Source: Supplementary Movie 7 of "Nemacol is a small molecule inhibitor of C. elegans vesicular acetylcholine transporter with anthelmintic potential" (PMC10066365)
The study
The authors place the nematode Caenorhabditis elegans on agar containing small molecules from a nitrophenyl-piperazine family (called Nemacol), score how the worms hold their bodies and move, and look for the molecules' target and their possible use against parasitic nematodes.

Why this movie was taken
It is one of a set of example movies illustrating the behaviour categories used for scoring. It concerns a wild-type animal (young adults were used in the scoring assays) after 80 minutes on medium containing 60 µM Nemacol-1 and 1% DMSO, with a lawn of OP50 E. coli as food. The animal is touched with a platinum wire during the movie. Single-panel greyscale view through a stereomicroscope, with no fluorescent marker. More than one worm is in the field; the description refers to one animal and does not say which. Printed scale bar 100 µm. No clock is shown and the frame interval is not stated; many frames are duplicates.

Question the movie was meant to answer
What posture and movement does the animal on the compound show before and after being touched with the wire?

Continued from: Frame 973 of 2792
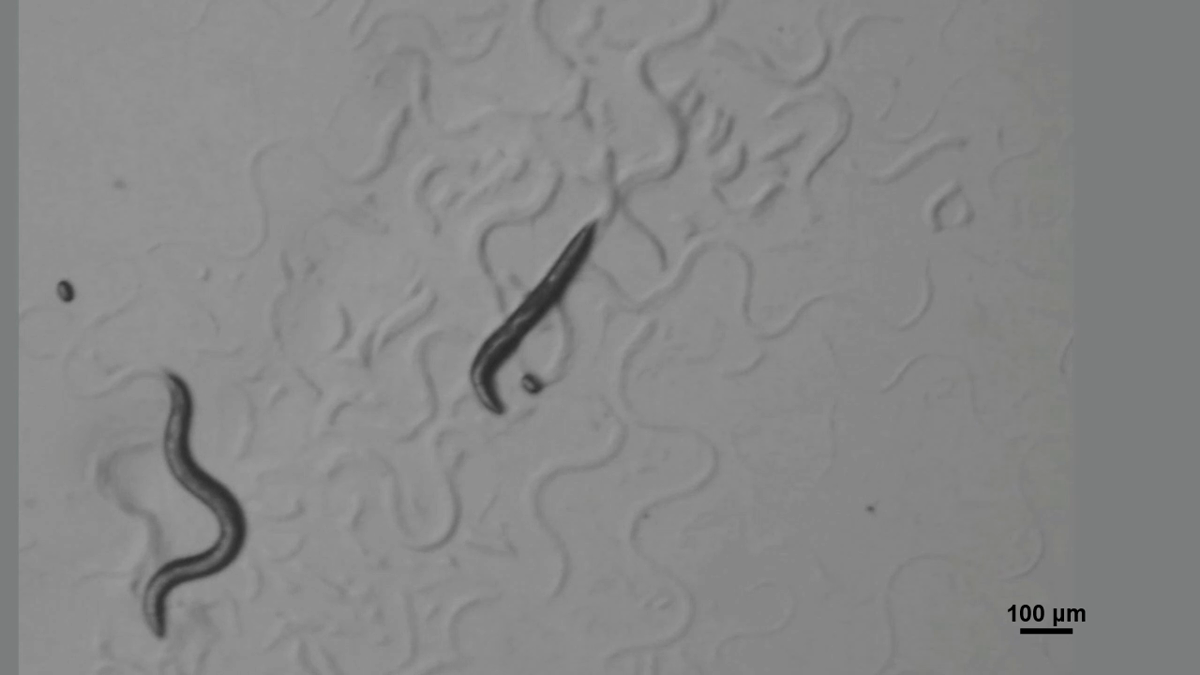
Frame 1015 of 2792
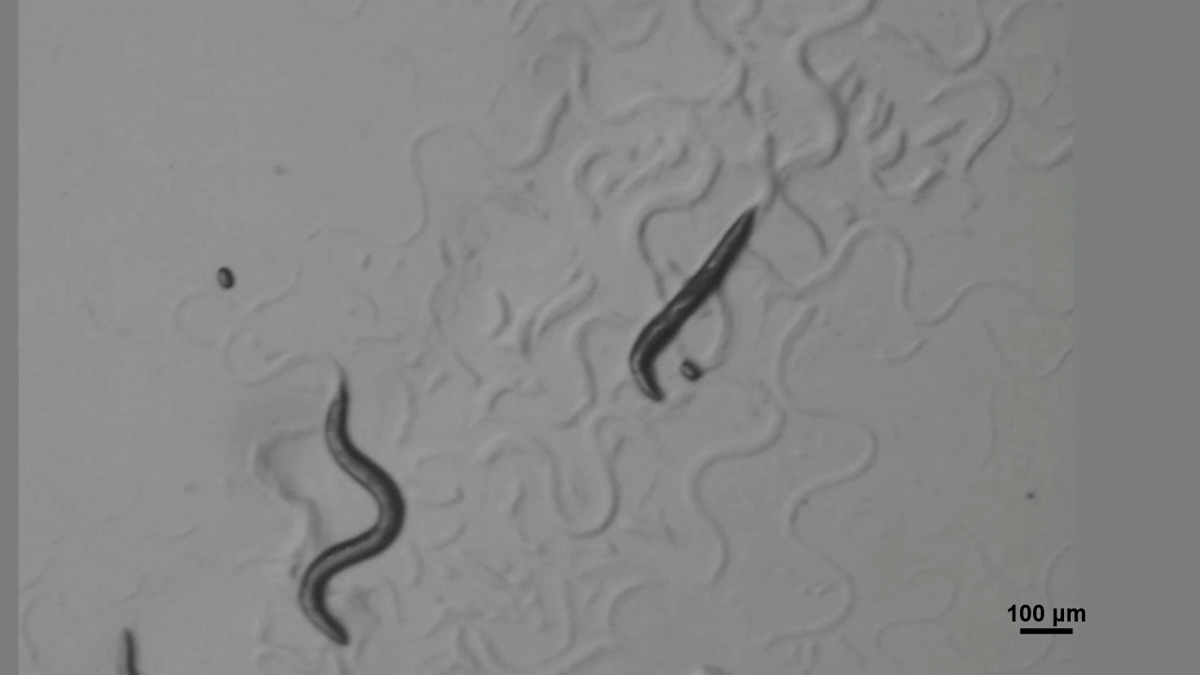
The outer worm keeps crawling forward and extends its latest head bend, so alternation between the two sides continues on Nemacol-1. Relative to the lawn, its head gains roughly 60 µm and curves further into the new bend. Its tail advances by about half as much along the track, while the middle bend barely moves. The neck muscle on the inside of that curve is therefore probably still shortening as the wave follows behind.

The whole field slides about 300 µm as the plate or camera is moved. The outer worm shows no visible reversal, and the central one keeps its hook, length and position beside its egg. Smooth movement may be too weak a stimulus to trigger the touch receptor neurons, so neither result shows insensitivity.

The shift brings a dark, tapered end into view, probably of a third worm. It travels only with the lawn, but too little of it is visible to judge its posture. No wire contact is seen.

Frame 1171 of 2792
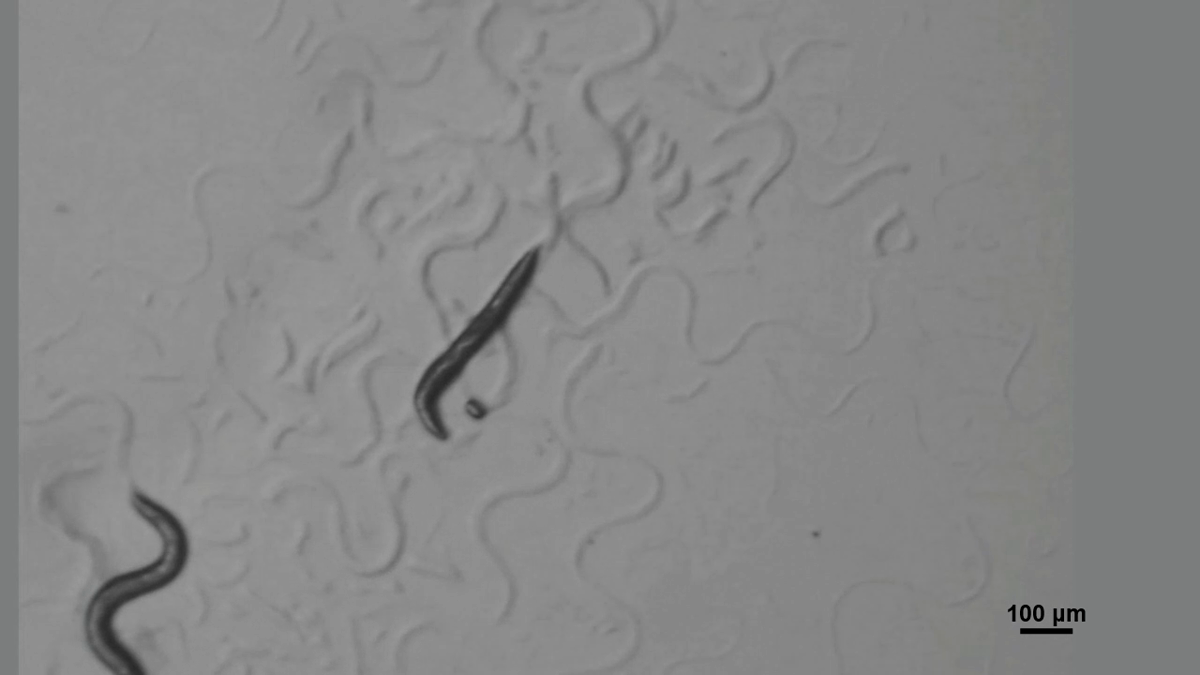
The outer worm keeps driving its forward wave on Nemacol-1. Measured against the lawn, its tail is drawn roughly 180 µm along the track, out of the straight stretch and into the middle bend, which itself stays nearly fixed. Its head has left the field, so only the tail shows that the run continues; no reversal interrupts it.

The central worm keeps its hook, straight trunk and pale seam, moving only with its egg as the plate is shifted by about 400 µm. No wire appears, so its stillness remains untested.

The shift briefly reveals another worm at the edge of view, with at least part of its body curled into a tight loop. In *C. elegans* generally, weakened acetylcholine signalling can produce coiling, because dorsal and ventral contraction no longer alternate properly. That is a possibility here, but a deep turn by a healthy animal could look similar, and the view is too short and partial to decide. The animal then passes out of view with the lawn.

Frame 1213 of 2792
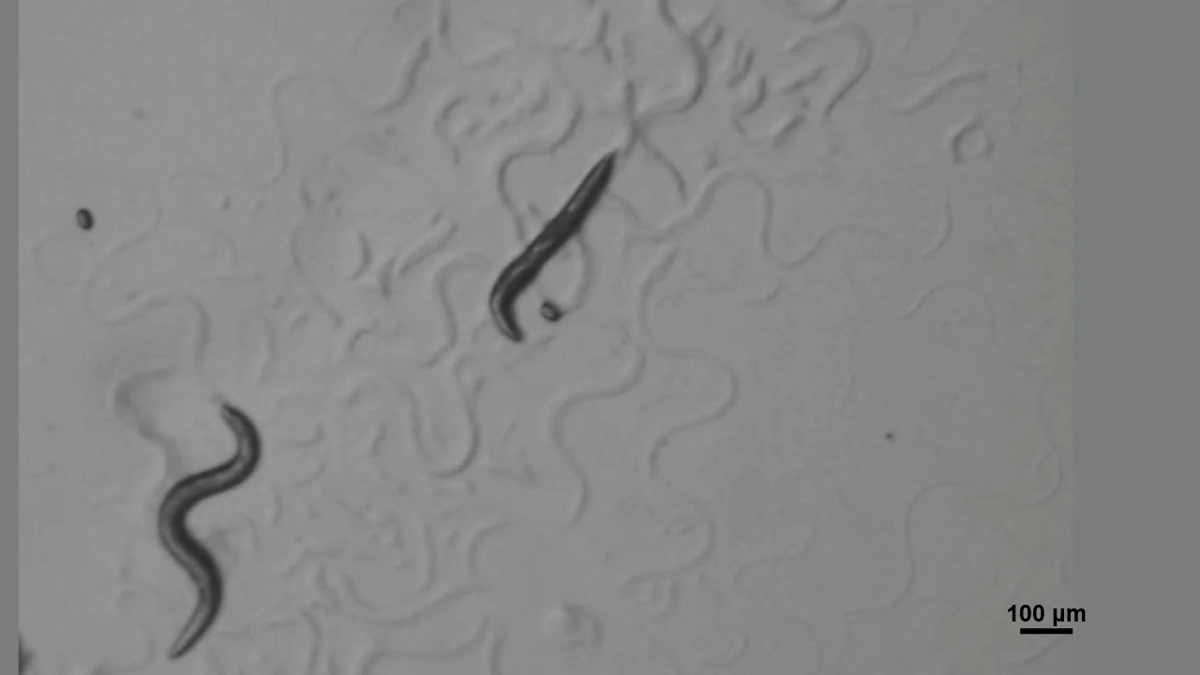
The outer worm is still crawling forward on Nemacol-1, and with its head back in view the whole wave can be read at once. Bends alternate along the full body, from the thin tail to a fairly straight, slightly curved head reaching away from the last bend. Measured against the lawn, the tail slips about 30 µm along its track, while the two bends behind the neck stay in place as the body threads through them. Dorsal and ventral muscle are therefore still contracting in turn, and nothing suggests the partial coiling or rigidity that would point to a fault in the motor circuit. The short advance fits slow crawling on food.

The central worm's hook, length and straight trunk are unchanged; it moves only with its egg as the plate shifts by roughly 230 µm. No wire appears, so its stillness is again unprovoked. A dark edge at the field's corner may be another worm, but it shows no posture.

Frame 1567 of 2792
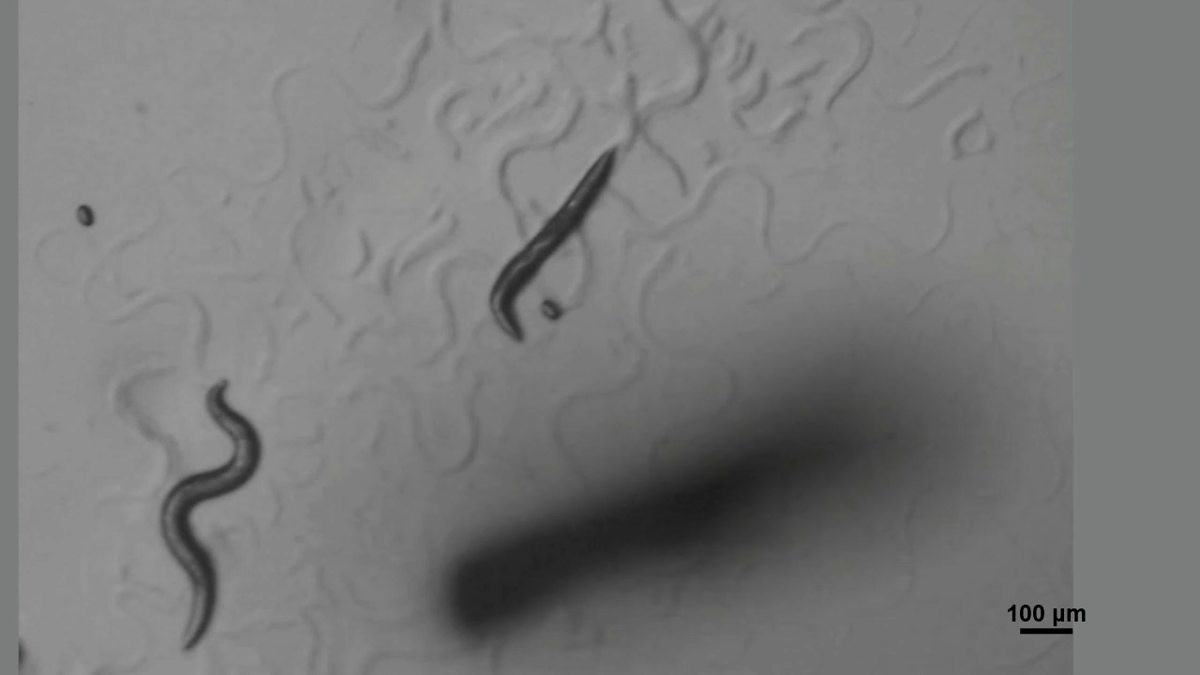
The outer worm finishes its forward run and reverses slowly, so it can still switch direction on Nemacol-1. It first advances about 80 µm, its tail drawn into the bend behind and its head reaching the field edge, then pauses. It next backs up roughly 100 µm: the tail slides out again, first nearly to where it began and then a little beyond, where its tip bends to the other side. That new tail bend suggests a wave starting from the rear, probably under A-type motor neuron drive. Both ends taper at this resolution, so head and tail rest on the earlier assignment.

Backing begins before the wire comes into view, which favours a spontaneous reversal over a touch response.

The central worm keeps its hook, length and place beside its egg. The out-of-focus wire now lies between the two animals without visibly reaching either, so this stillness remains untested by touch.

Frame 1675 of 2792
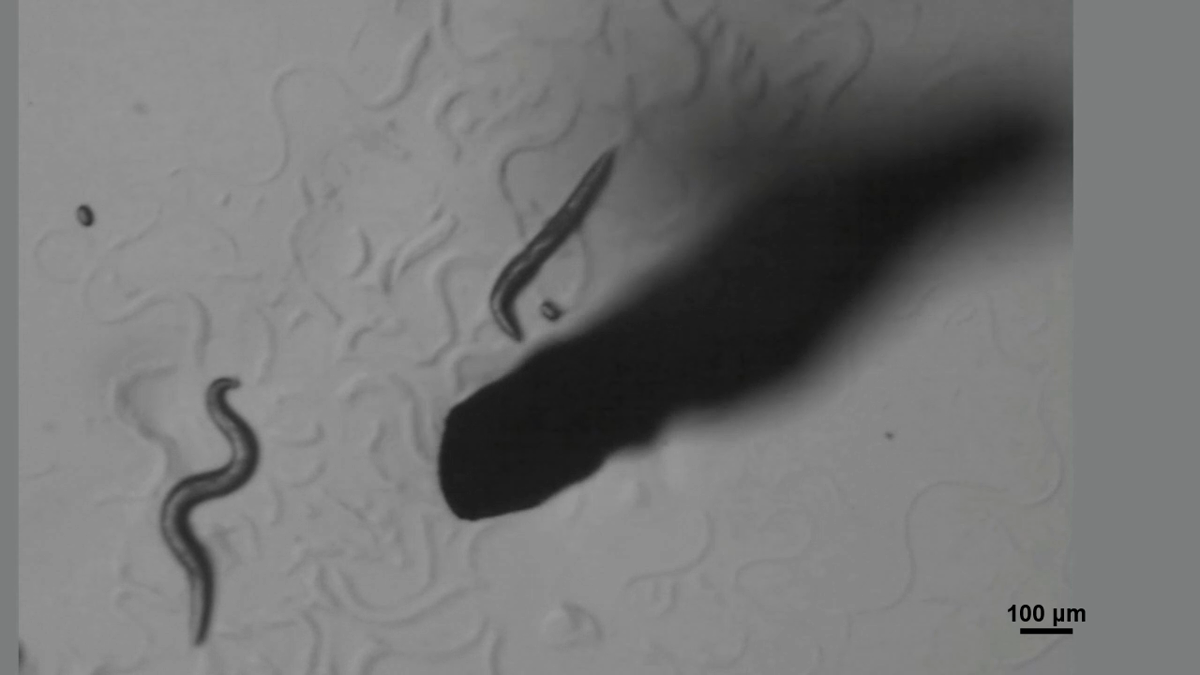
The outer worm continues its slow reversal on Nemacol-1, extending the wave that began at its tail. The tail tip pushes about 30 µm farther and curls more tightly to the side, so muscle on the inside of that bend is probably still shortening. The head end draws back by a similar small amount and straightens slightly, while the middle bends stay nearly fixed. The wire never reaches this animal, and its backing started before the wire arrived, so a touch response is still unlikely.

The central worm does not move as the wire comes into focus, meaning its tip is now near the agar surface, and advances, retreats and returns to lie almost against the hooked end. Its hook, trunk length and pale seam stay the same, with no withdrawal or bend. Its body and the neighbouring egg are not pushed, so contact is not shown. Mere closeness should not excite the touch receptor neurons, so this remains the moment before the test.

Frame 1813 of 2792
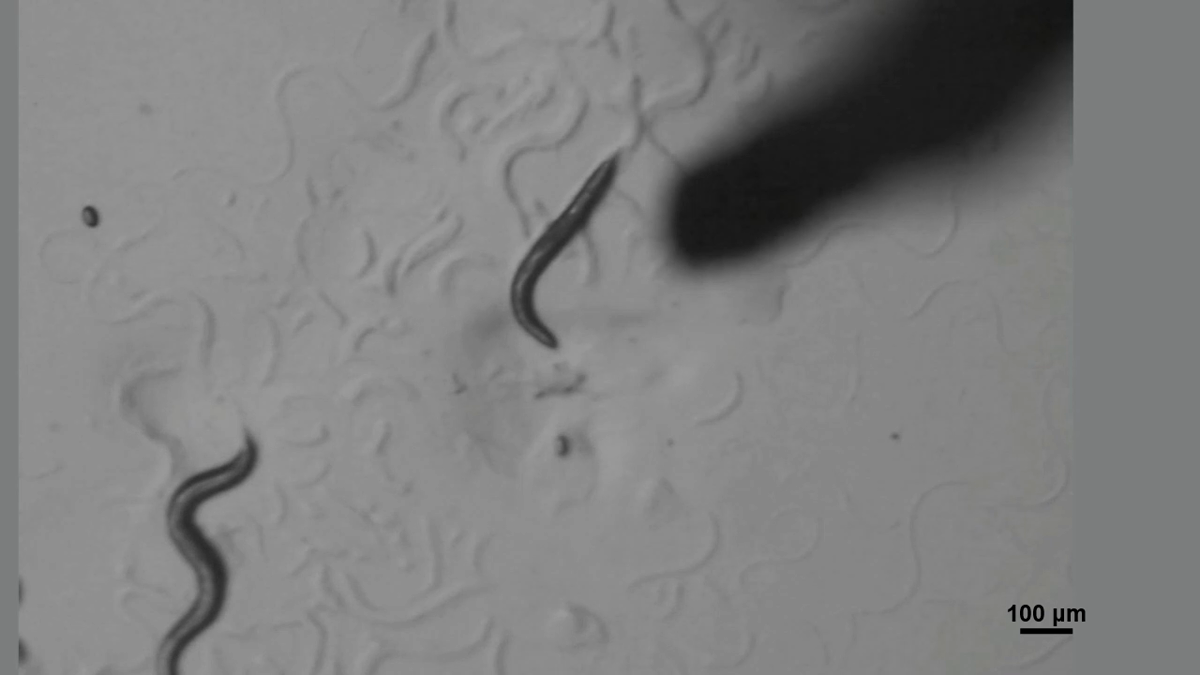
The central worm finally gets its touch test and does not crawl away, which points to a fault somewhere between touch sensing and muscle contraction. The wire, in focus and so at agar level, reaches the hooked end and passes over nearly half the body. It scrapes the lawn and drags the neighbouring egg roughly 250 µm away. Once it lifts, the worm's tapered end is where it was, with no travelling bend and no new groove. Only the hook has changed, opening into a smoother, slightly slimmer curve with its tip shifted about 60 µm, probably because the wire pushed it; a weak active bend under the wire cannot be excluded. The body does not spring back, which gives weak evidence against a strongly contracted hook, but adhesion to the wet lawn could hold any shape. Its length is nearly unchanged.

The outer worm, untouched, switches to forward crawling as the wire works nearby. Its tail is drawn in by roughly 150 µm, quickly then slowly, possibly prompted by vibration.

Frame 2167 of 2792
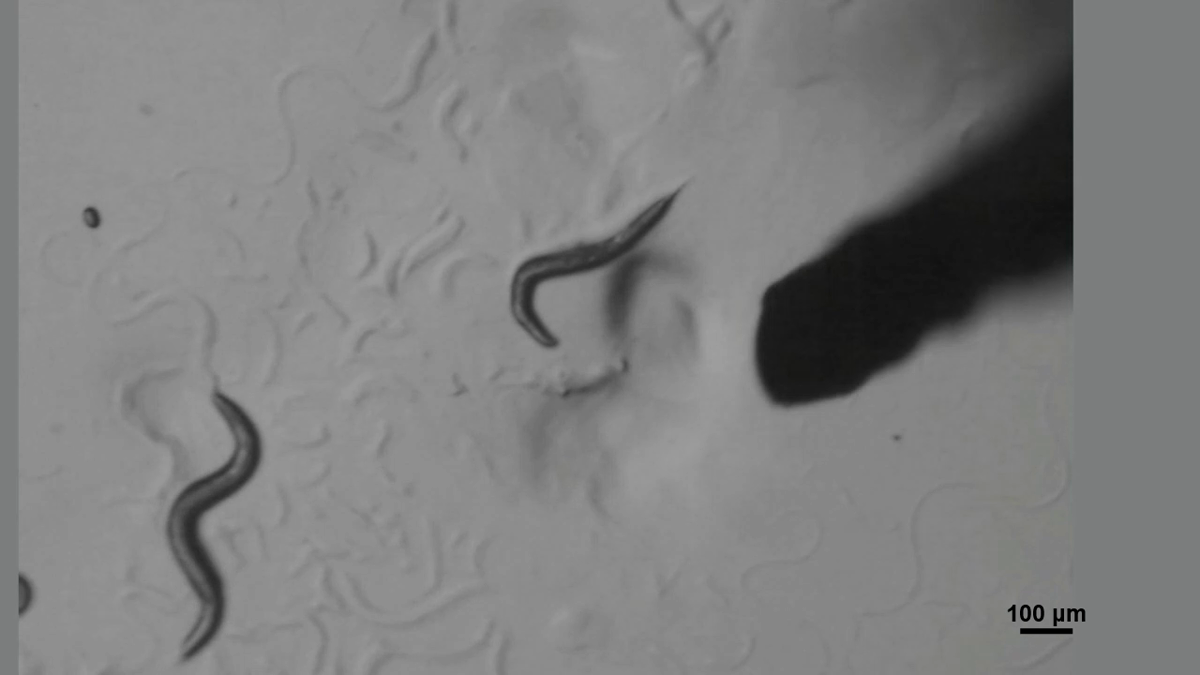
The central worm fails a strong, repeated touch test and is moved passively, with no visible muscle force to escape the wire. The wire presses onto its tapered half and bends it round toward the hooked end. Once released, the body keeps that U shape, neither springing back nor crawling on. Later strokes beside it accompany a swing of the same half outward and then back up, while the hooked tip stays in place. Because the once-straight trunk folds this easily without shortening, rigid contraction is less likely. The wire is far stronger than a worm, however, and the wet lawn can hold whatever shape it leaves, so limpness is probable and not proven. An active swing hidden between strokes cannot be excluded, but whenever the wire is clear of the body its shape stays fixed. Loss of acetylcholine drive to muscle could produce this; so could failure of the muscle itself.

The outer worm first slips forward briefly, then slowly backs more than 100 µm through nearly fixed bends, if the earlier head-tail assignment holds. Its working waves show that the two animals' motor states differ sharply.

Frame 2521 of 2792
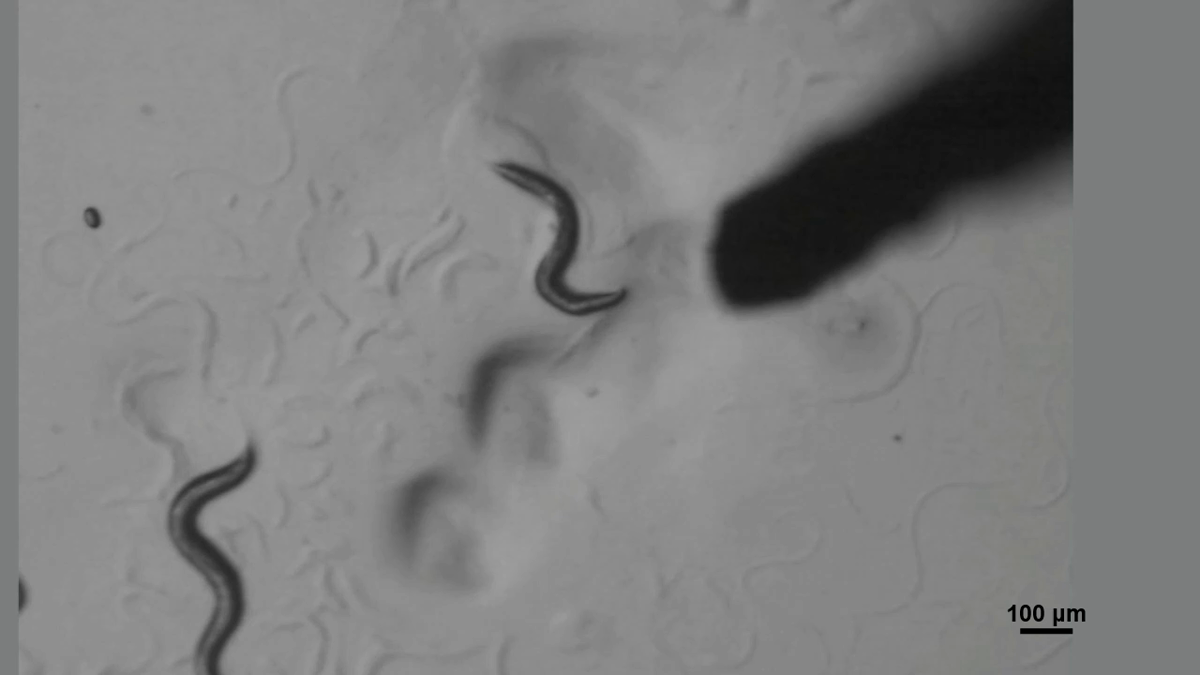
The central worm fails touch at both ends and lets the wire pose it, which strengthens the case for paralysis. The wire drags the tapered end about 350 µm across to the opposite side, while the hooked half stays put. After release the body holds an S-shape with no travelling bend. Later the wire reaches the hooked end, and that end swings about 170 µm in turn while the tapered half stays still. This S-shape resembles a crawling posture, but it follows the wire's strokes, so posture alone would mislead. The body is now slightly longer and about a tenth slimmer than before touch. Lost muscle tone would do this, but so would stretching or fluid loss caused by the wire.

In *C. elegans* generally, front and rear touch use different sensory neurons. Failure at both ends therefore points to a shared later step, probably motor drive or muscle; brief twitches under the wire cannot be excluded.

The outer worm backs about 50 µm, pauses, then crawls forward nearly 200 µm, if its head assignment holds. Forward movement starts around the time the wire gouges the nearby lawn, so vibration may have prompted it.

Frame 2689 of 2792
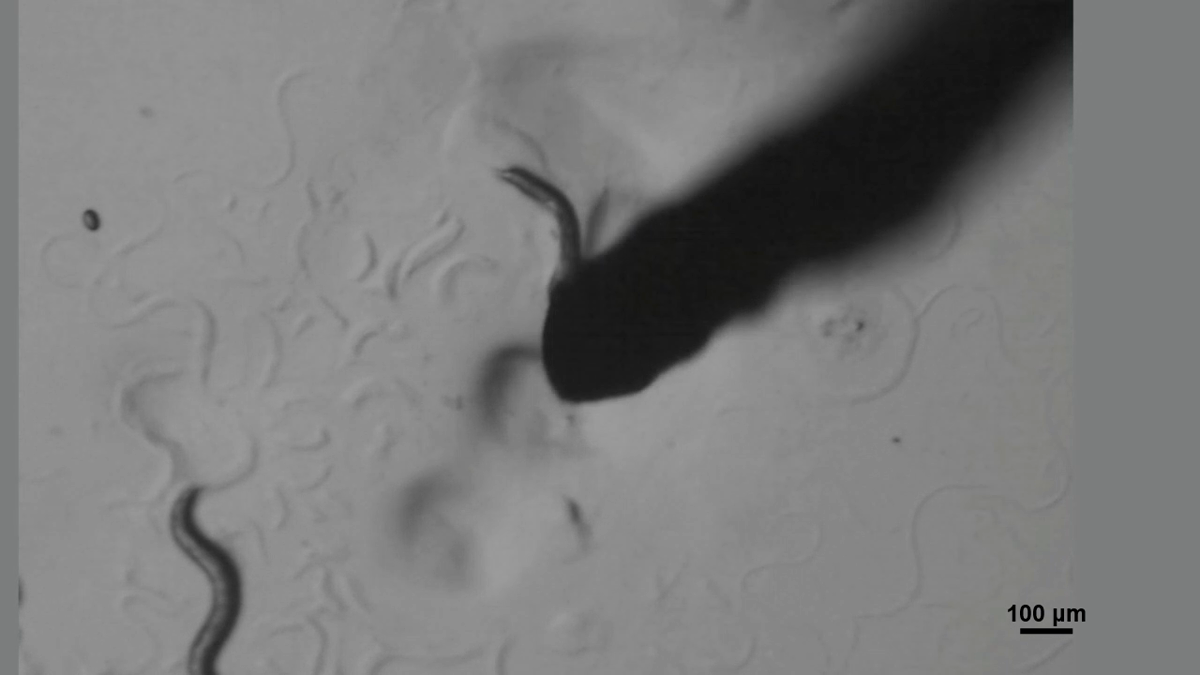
The central worm still behaves passively, its free end going where the wire takes it and staying there. The end nearest the wire unbends from its sideways curve by about 120 µm as the wire sweeps past, and holds that straighter shape when the wire withdraws. After another stroke it swings back almost to its starting bend, beside a fresh furrow leading toward the wire. The opposite half stays nearly fixed, and no bend travels into it. That reversible, local bending without visible recoil fits muscle too weakly active to resist, whether from lost motor drive or failing muscle. Active movement hidden by the strokes remains possible. The wire now covers the manipulated half, so its present shape is unknown.

The outer worm continues forward by about 170 µm, its presumed tail drawn into the first bend, then slips back by a few tens of micrometres and pauses with its bends held. It slows while the wire keeps working on its neighbour, so nearby disturbance does not reliably sustain its crawling.

